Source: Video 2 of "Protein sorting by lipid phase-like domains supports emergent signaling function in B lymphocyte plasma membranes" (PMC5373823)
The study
The authors use two-colour super-resolution localization microscopy of mouse B cells to ask how the B cell receptor (BCR) and membrane-anchored probes are distributed in the plasma membrane when the receptor is clustered.

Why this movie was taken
It is one of three live-cell movies, each pairing BCR with a different probe. It shows one live cell, apparently of the CH27 mouse B lymphoma line, imaged in TIRF at the membrane next to the glass. Magenta: BCR, labelled with a biotinylated, silicon rhodamine-tagged anti-IgM fragment. Green: TM, a short transmembrane peptide used as a marker of disordered membrane, fused to mEos3.2. Streptavidin crosslinks the receptors at time 0. Each picture is reconstructed from 100 raw camera frames (2 s) of single-molecule localizations; one molecule can give several localizations, and only some of the molecules present are detected. The printed clock runs from -2.88 to 7.84 min. Single panel; scale bar 5 µm.

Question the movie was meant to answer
How are BCR and TM distributed over the membrane before and after receptor crosslinking, and does either distribution change?

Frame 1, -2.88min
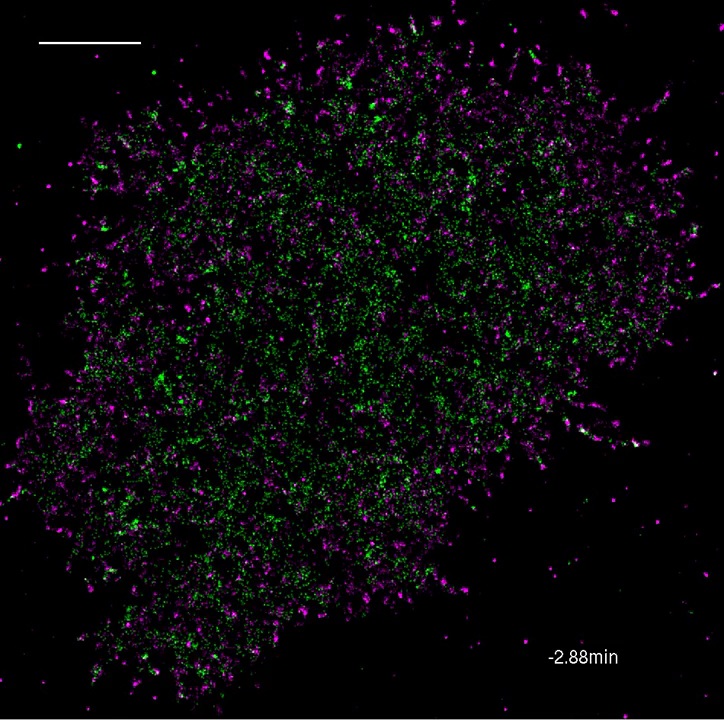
This B cell is resting with respect to its antigen receptor: streptavidin will not arrive for almost three minutes, and the BCR is still spread over the membrane against the glass. Each BCR is a membrane IgM paired with Igα/Igβ, whose cytoplasmic tails are phosphorylated by Src-family kinases such as Lyn and opposed by phosphatases such as CD45. From other work, antigen that clusters receptors tips this balance toward phosphorylation, and one proposal is that clusters stabilise an ordered lipid environment that favours Lyn and disfavours CD45. TM tests the other side: with little beyond its membrane span, it should report where disordered membrane lies. Streptavidin will bridge the biotinylated anti-IgM fragments, and the question is whether TM then avoids, ignores or joins the clusters.

For now the two intermingle at fine scale, with no large receptor patches. BCR forms many small specks, relatively more abundant toward the cell margin and along thin protrusions, while TM is finely scattered and dominates the interior. That difference is cell-wide and probably reflects membrane topography or adhesion rather than lipid phase. Small specks of either probe may be one molecule localized repeatedly, and BCR specks beyond the cell are probably label stuck to glass.

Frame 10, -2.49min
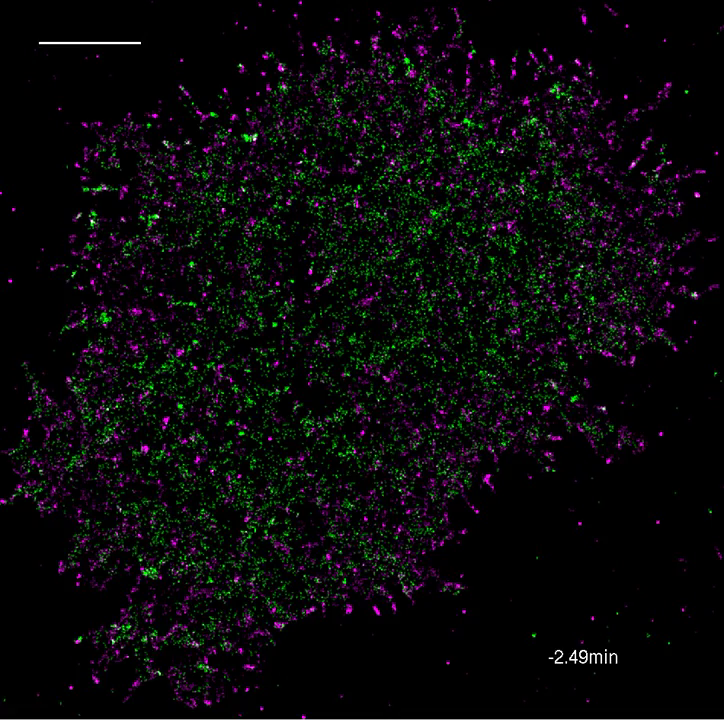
The resting B cell is holding a steady state: its footprint barely changes, and BCR and TM stay finely intermixed, with BCR still relatively enriched toward the margin. Within that stable pattern, individual specks of both probes appear and vanish from one 2 s reconstruction to the next, and none grows into a lasting patch. This supports the earlier reading that many are single molecules localized several times before they bleach, blink or diffuse away, rather than stable receptor islands. BCR looks clumpier than TM, probably in part because a large receptor complex diffuses more slowly than a single-span peptide, so its repeated localizations stay closer together, although the dyes' different blinking could do the same.

The cell edge is livelier. The thin BCR- and TM-bearing protrusions change shape, and one loop-like extension now looks broader and more diffuse, probably through actin-driven remodelling. This ordinary turnover and edge motion set the baseline that any crosslinking effect must exceed.

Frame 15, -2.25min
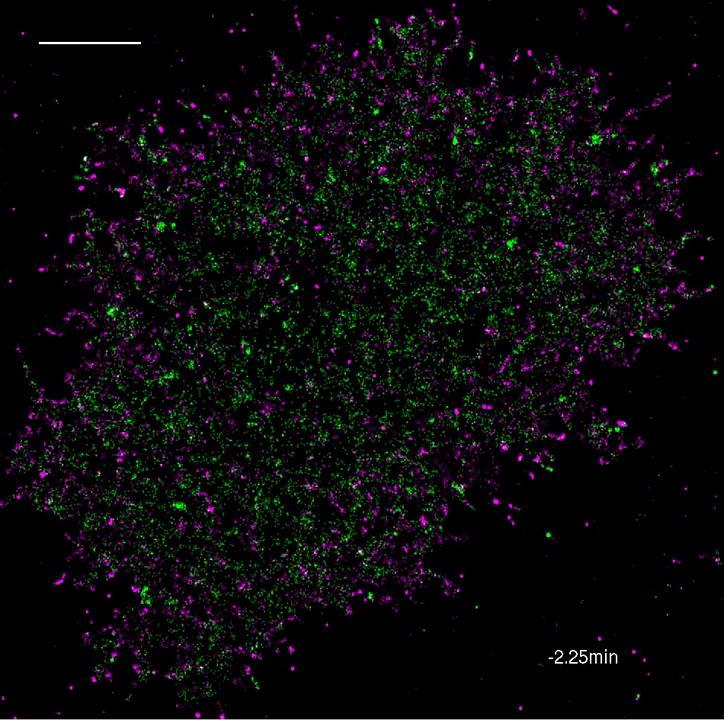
The B cell is still at rest, with no net change over these 15 seconds: its footprint holds, BCR stays relatively enriched toward the margin, and TM still dominates the interior. The gaps between TM localizations shift rather than persist, so they look like sparse sampling, not stable domains that exclude the probe.

TM also forms compact spots, in the interior as well as near the edge, that appear and fade without a matching BCR patch. The brighter ones have a root-mean-square radius of about 0.3 µm. That is the size of cloud a single TM molecule would leave if it diffused through the membrane for part of the 2 s and was localized again and again, so most are probably long-lasting single molecules. Brief trapping in a membrane fold, or TM in a vesicle near the glass, would look similar. They are a caution for later: a bright TM spot alone does not show a disordered lipid domain.

The thin extensions keep changing shape, and one lobe now seems joined to the cell by a sparser neck, which may be remodelling or simply few localizations.

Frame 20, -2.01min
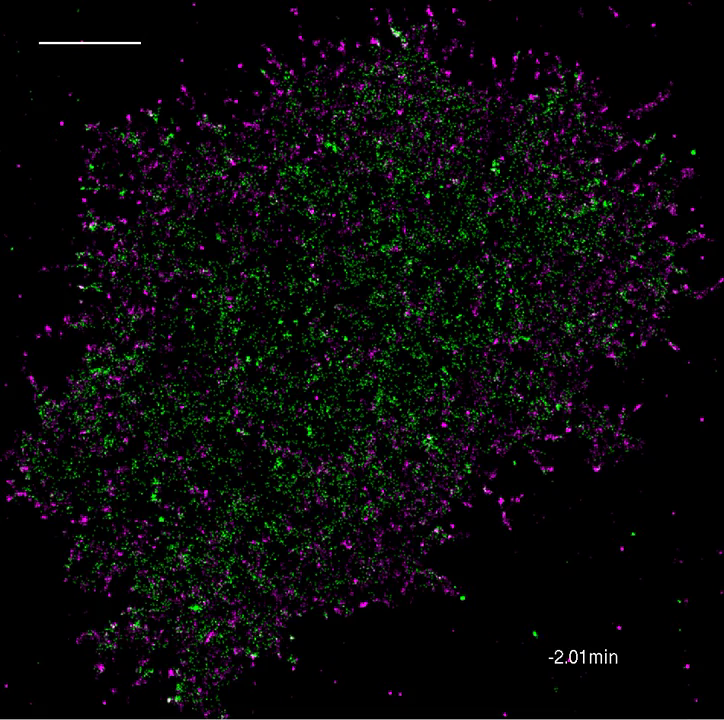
The B cell remains at rest. BCR still leans toward the margin, TM still fills the interior, and neither probe builds a lasting patch. The compact TM spots seen 15 seconds ago have mostly gone and others have appeared elsewhere, many lasting only one or two 2 s reconstructions. That fits brief trapping or slow diffusion of single molecules better than standing domains.

Membrane shape outlasts these specks. A thin, BCR-lined extension beyond the margin keeps nearly the same line throughout, although its individual localizations change. It is probably an actin-supported filopodium, or a retraction fibre left on the glass, along which receptors are confined. Such structures can line up or concentrate BCR without any crosslinking, so edge clumps are weak evidence of clustering.

The lobe that seemed joined by a sparse neck now looks more continuous with the cell, so that gap was probably mostly sparse sampling, although some remodelling is possible.

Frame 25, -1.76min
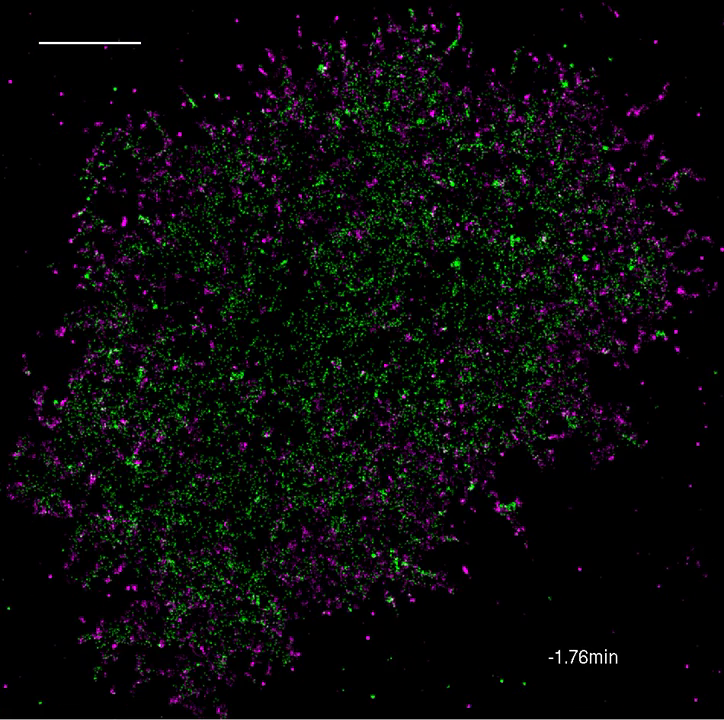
The B cell stays at rest for another 15 seconds. BCR remains relatively enriched toward the margin, TM dominates the interior, and the compact spots of either probe keep turning over without building a patch.

The thin protrusions add something useful: they are not reserved for BCR. A short extension below the cell's flank, lined mostly by BCR a few seconds ago, now carries a compact TM spot, and TM also traces short lines among the protrusions along the upper margin. TM can therefore enter these structures, which favours the earlier view that BCR's bias toward the edge is not simply lipid-phase exclusion of TM. A TM molecule confined to a narrow tube would be localized repeatedly along it, so these lines probably report membrane shape.

The longer BCR-lined extension still holds roughly its line, though more patchily. That could be sparse sampling, so I would not call it retraction.

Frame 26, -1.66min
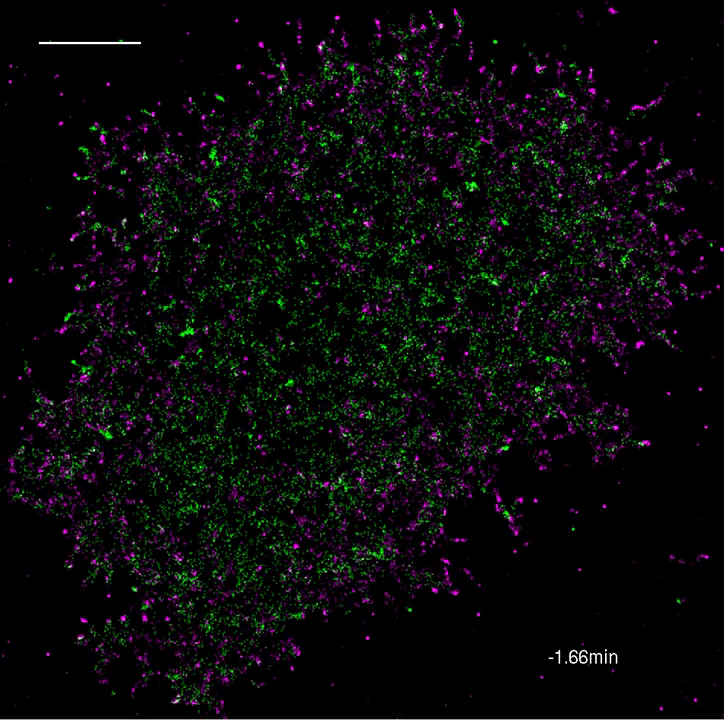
The resting B cell does not change its overall organisation in these 6 seconds: BCR still leans toward the margin, TM still fills the interior, and neither builds a lasting patch. Almost all the compact TM spots have been replaced, with the two brightest interior ones gone and new ones a micrometre or more away. Whatever holds a TM molecule in place, or keeps it detectable, therefore usually lasts only seconds, too brief for a standing domain.

The long extension beyond the upper margin is again traced by a nearly continuous line of BCR, which supports sparse sampling rather than retraction as the reason it looked patchy. On the short extension below the flank, TM has gone from a compact blob to a thinner streak alongside BCR. TM probably moves along this narrow membrane, or another molecule is now being detected there; either way, both probes still share it.

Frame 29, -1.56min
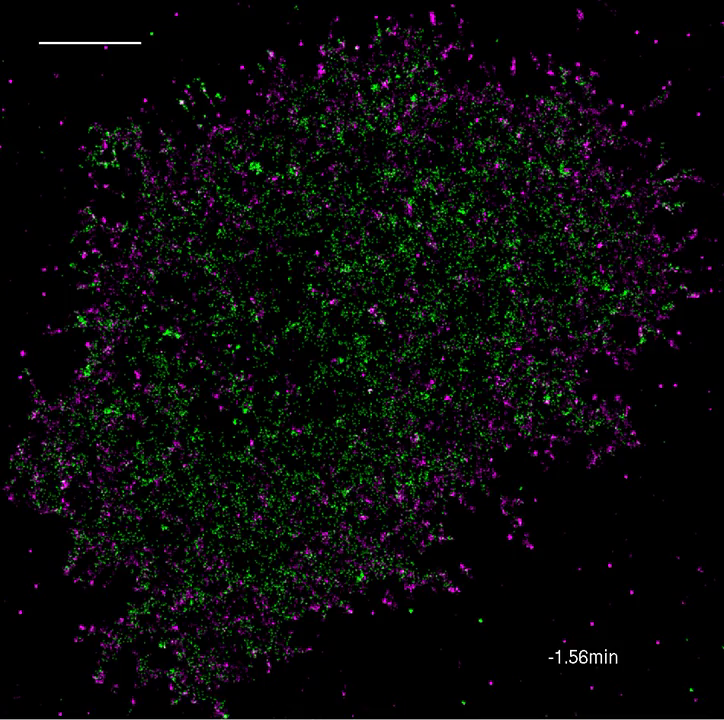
The B cell is still resting, and its overall BCR and TM pattern is unchanged, but one compact TM spot can be followed from one reconstruction to the next. It starts just inside the upper left margin and covers about 2 µm in 6 s, slanting inward in short, unequal steps and without gathering a BCR patch. Movement of that size needs no motor: random diffusion at roughly 0.2 µm²/s would produce it. The spot is therefore probably one TM molecule that stays fluorescent for several seconds while it wanders in the membrane. A small vesicle carrying TM is possible, and unrelated molecules appearing in sequence could mimic part of a track. This qualifies my last note: a spot that vanishes from one place may have moved rather than dispersed.

Most other spots still turn over. The short extension below the flank briefly shows a compact TM spot again, then only BCR, consistent with TM passing through or going undetected.

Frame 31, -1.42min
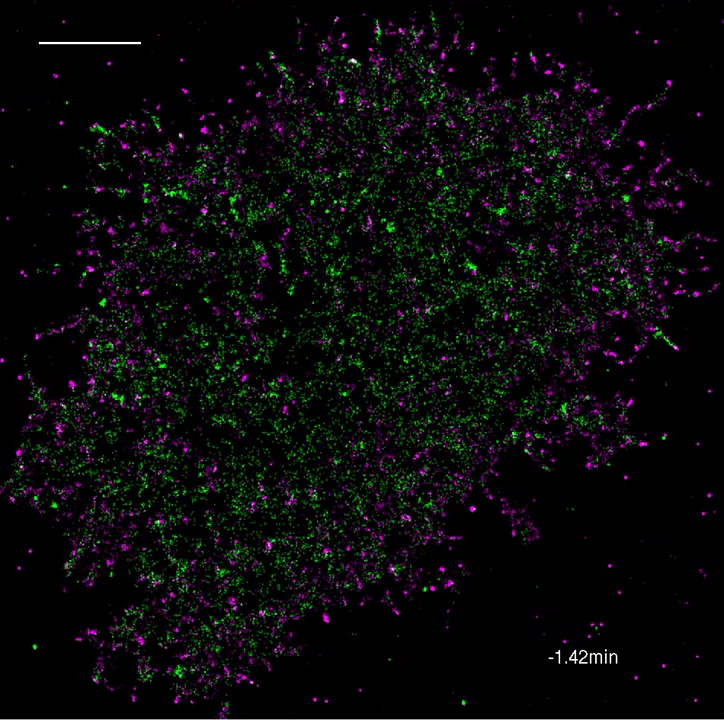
The B cell is still resting, with no cell-wide change in BCR or TM, and the wandering TM spot takes another step. It moves roughly 1 µm in about 2 s, now turning sharply toward the cell centre from its earlier, more oblique path. A change of direction like this fits random diffusion of one TM molecule better than a carrier on a straight track. By the end, 6 s later, a looser TM clump lies about 1.3 µm away, and a separate TM streak about 2 µm long lies further inward. The gap and the other nearby TM spots leave both links uncertain. A second bright TM spot stays nearly in place before vanishing, so the molecules differ in mobility.

At the margin, TM traces several thin protrusions, one with BCR at its tip, and the long BCR-lined extension is again nearly continuous. Both support shared access to narrow membrane, with patchiness coming from sampling.

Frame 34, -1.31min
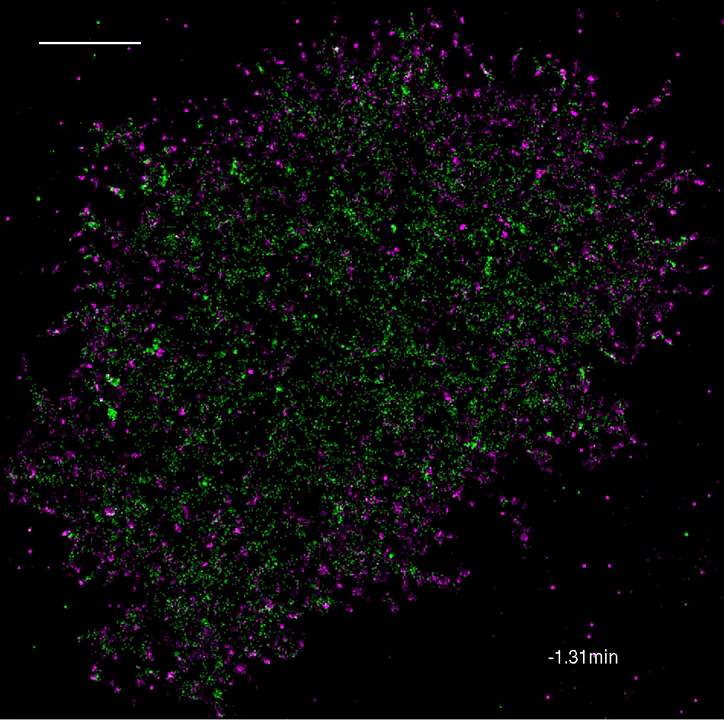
The B cell is still resting, with BCR biased toward the margin, TM filling the interior and no lasting BCR patch. What is new is one interior TM spot that stays within about 0.2 µm through every reconstruction of these 6 to 7 s, becoming smaller without gathering BCR. TM there is probably held in a docked vesicle or membrane pit, or is a slowly bleaching immobile molecule or aggregate. This tempers the view that spots last only seconds: a minority are stable without crosslinking.

A second TM spot can be followed roughly 1.5 to 2 µm toward the upper margin. With the earlier spot heading inward, the directions now differ, as expected for TM molecules diffusing at random, so nothing here points to directed traffic. The earlier 2 µm streak has gone, leaving its link to that spot unproven.

BCR also moves: one briefly traces an arc just under 1 µm long, probably a single receptor or small group diffusing before streptavidin arrives.

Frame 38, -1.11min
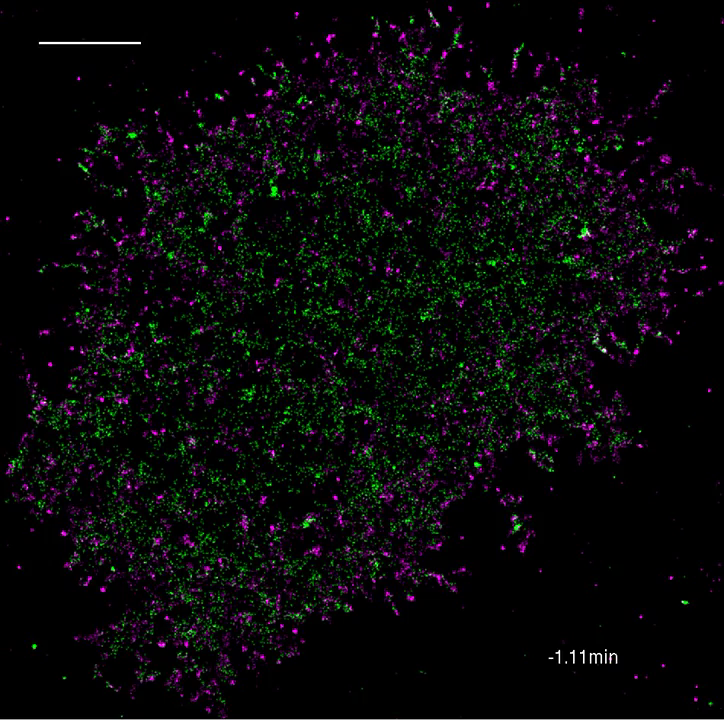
The B cell is still resting, about a minute before streptavidin: BCR keeps its margin bias, TM fills the interior, and no lasting receptor patch forms. The interior TM spot that I called stable remains for about 2 s, then is gone within the next 6 s, so its holding site, or the detectability of its molecules, was temporary.

Two other TM spots behave differently. One, beneath the upper margin, holds within about 0.3 µm for some 4 s while fading, probably a pit, a docked vesicle or a slowly bleaching molecule. Nearby, successive TM clumps wander roughly 2 µm inward in 12 s, slow enough to be a single TM molecule diffusing in the membrane, though unrelated molecules could mimic it.

BCR and TM briefly coincide at a few points, including near the margin, and TM reappears on the short extension beside BCR. Such overlap already occurs without crosslinking, so isolated coincidences later will not demonstrate recruitment.

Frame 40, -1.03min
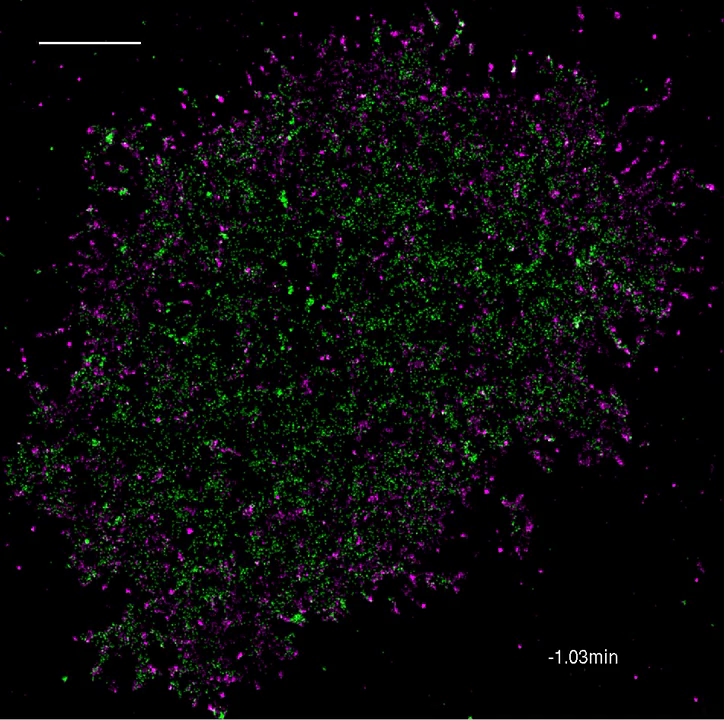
The B cell is still resting a minute before streptavidin, and five seconds bring no cell-wide change: BCR keeps its margin bias, TM fills the interior, and no lasting receptor patch forms.

The clearest new detail is a TM spot that had BCR beside it, inside the margin opposite the main TM clumps. Within about 2 s it gives way to a looser streak over 1 µm long, and BCR does not accumulate there. TM probably dispersed, or its carrier moved, although newly detected molecules could also explain it. That association was therefore transient, supporting the earlier caution about coincidences.

Another interior TM clump persists within roughly 0.5 µm, probably on a slowly moving vesicle or in a membrane fold.

On one thin upper protrusion, mixed TM and BCR gives way to mostly BCR, then to a spot where both overlap, so both probes still enter narrow membrane. The long BCR-lined extension is again more completely traced, now with a bend, as intermittent sampling predicts.

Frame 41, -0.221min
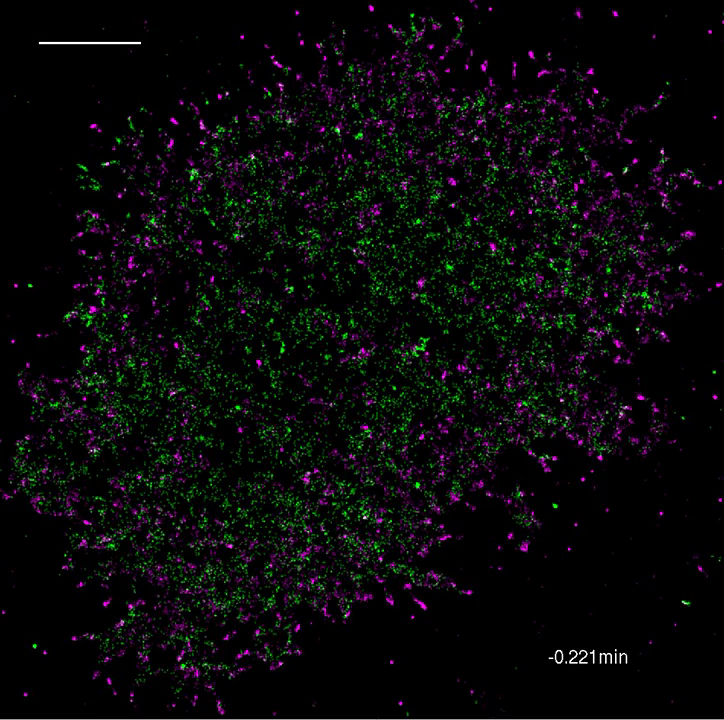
The B cell reaches the last seconds before streptavidin with its resting organisation intact: over these 49 s BCR keeps its margin bias, TM still fills the interior, and the few interior BCR clumps are no larger or more numerous than the earlier flicker. That is the baseline for judging crosslinking.

The clearest change is at the edge. On the lower right flank, a loop of membrane carrying BCR and some TM now reaches roughly 2 µm further out, probably through actin-driven protrusion, while the upper left lobe has been rearranged. The cell is thus remodelling its edge without receptor crosslinking. The long BCR-lined extension keeps its line but now carries TM near its tip, so it too admits both probes.

The earlier interior TM clumps are gone. A new irregular one, about 1 µm across with BCR beside it, may be a membrane fold or vesicle; one more coincidence without crosslinking.

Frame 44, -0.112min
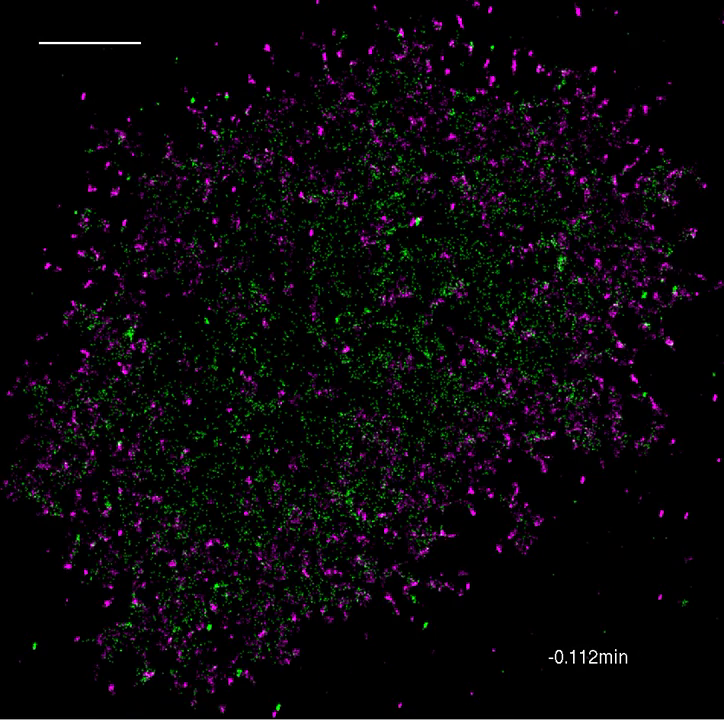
The B cell's BCR pattern changes in look, but probably not because receptors have stopped moving. Within about 6 s the BCR clouds become brighter and thicker across margin and interior, with many more saturated spots, while the total BCR signal stays the same. TM signal falls by about a quarter in the same seconds, all over the cell. Two differently labelled proteins changing together points to focus, illumination or vibration as the chamber is handled for streptavidin, rather than to bridging. The clock also still reads about 7 s before time 0. Receptors slowed by streptavidin should give sharper clouds, not thicker ones, although an early arrival is not excluded.

TM remains dispersed through the interior, with no matching cell-wide condensation. Its irregular clump stretches into a streak, loosens and disappears, favouring a transient fold or a diffusing molecule. Elsewhere, a TM spot gains an adjacent BCR speck, too isolated to show recruitment. The loop on the lower right flank persists, so the cell edge has not retracted there.

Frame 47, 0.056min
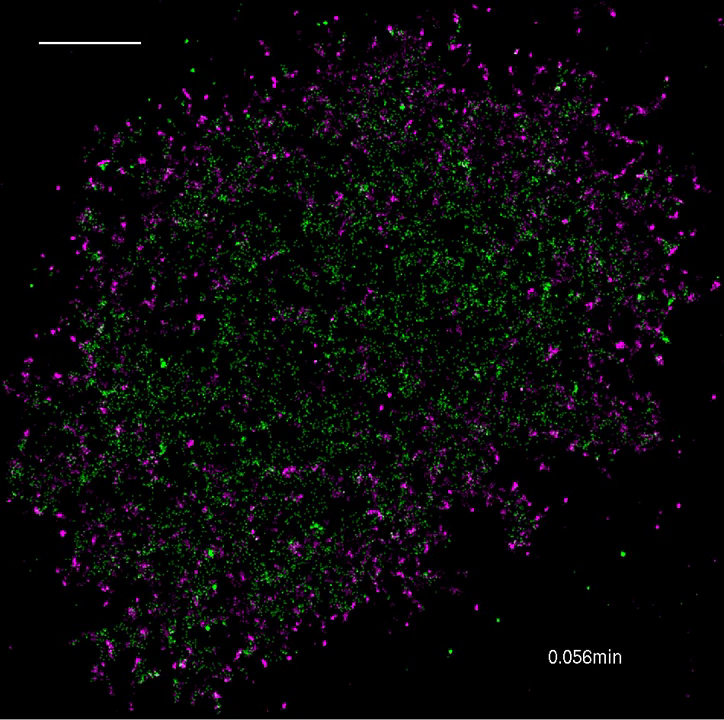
The B cell is within seconds of streptavidin's nominal arrival, and its BCR has not yet visibly begun to cluster. The thick interior clouds do not persist or grow: by 3 s after time 0 fewer remain, and BCR shows mainly faint, scattered patches there, with brighter specks toward the margin. The field, including specks on the glass, now shifts by 0.1 to 0.2 µm between reconstructions, as fluid addition would cause, so smeared clouds are a poor guide to receptor mobility here. Streptavidin must still reach the narrow gap against the glass and bridge receptors, so a delay is plausible.

TM remains dispersed through the interior. One TM spot stays within about 0.2 µm for roughly 8 s before vanishing, probably at a pit, a docked vesicle or on an immobile molecule, but its adjacent BCR speck is gone within 2 s, so that contact was transient. The lower right loop persists, and the long upper extension still carries BCR along a bent line, so neither has clearly retracted.

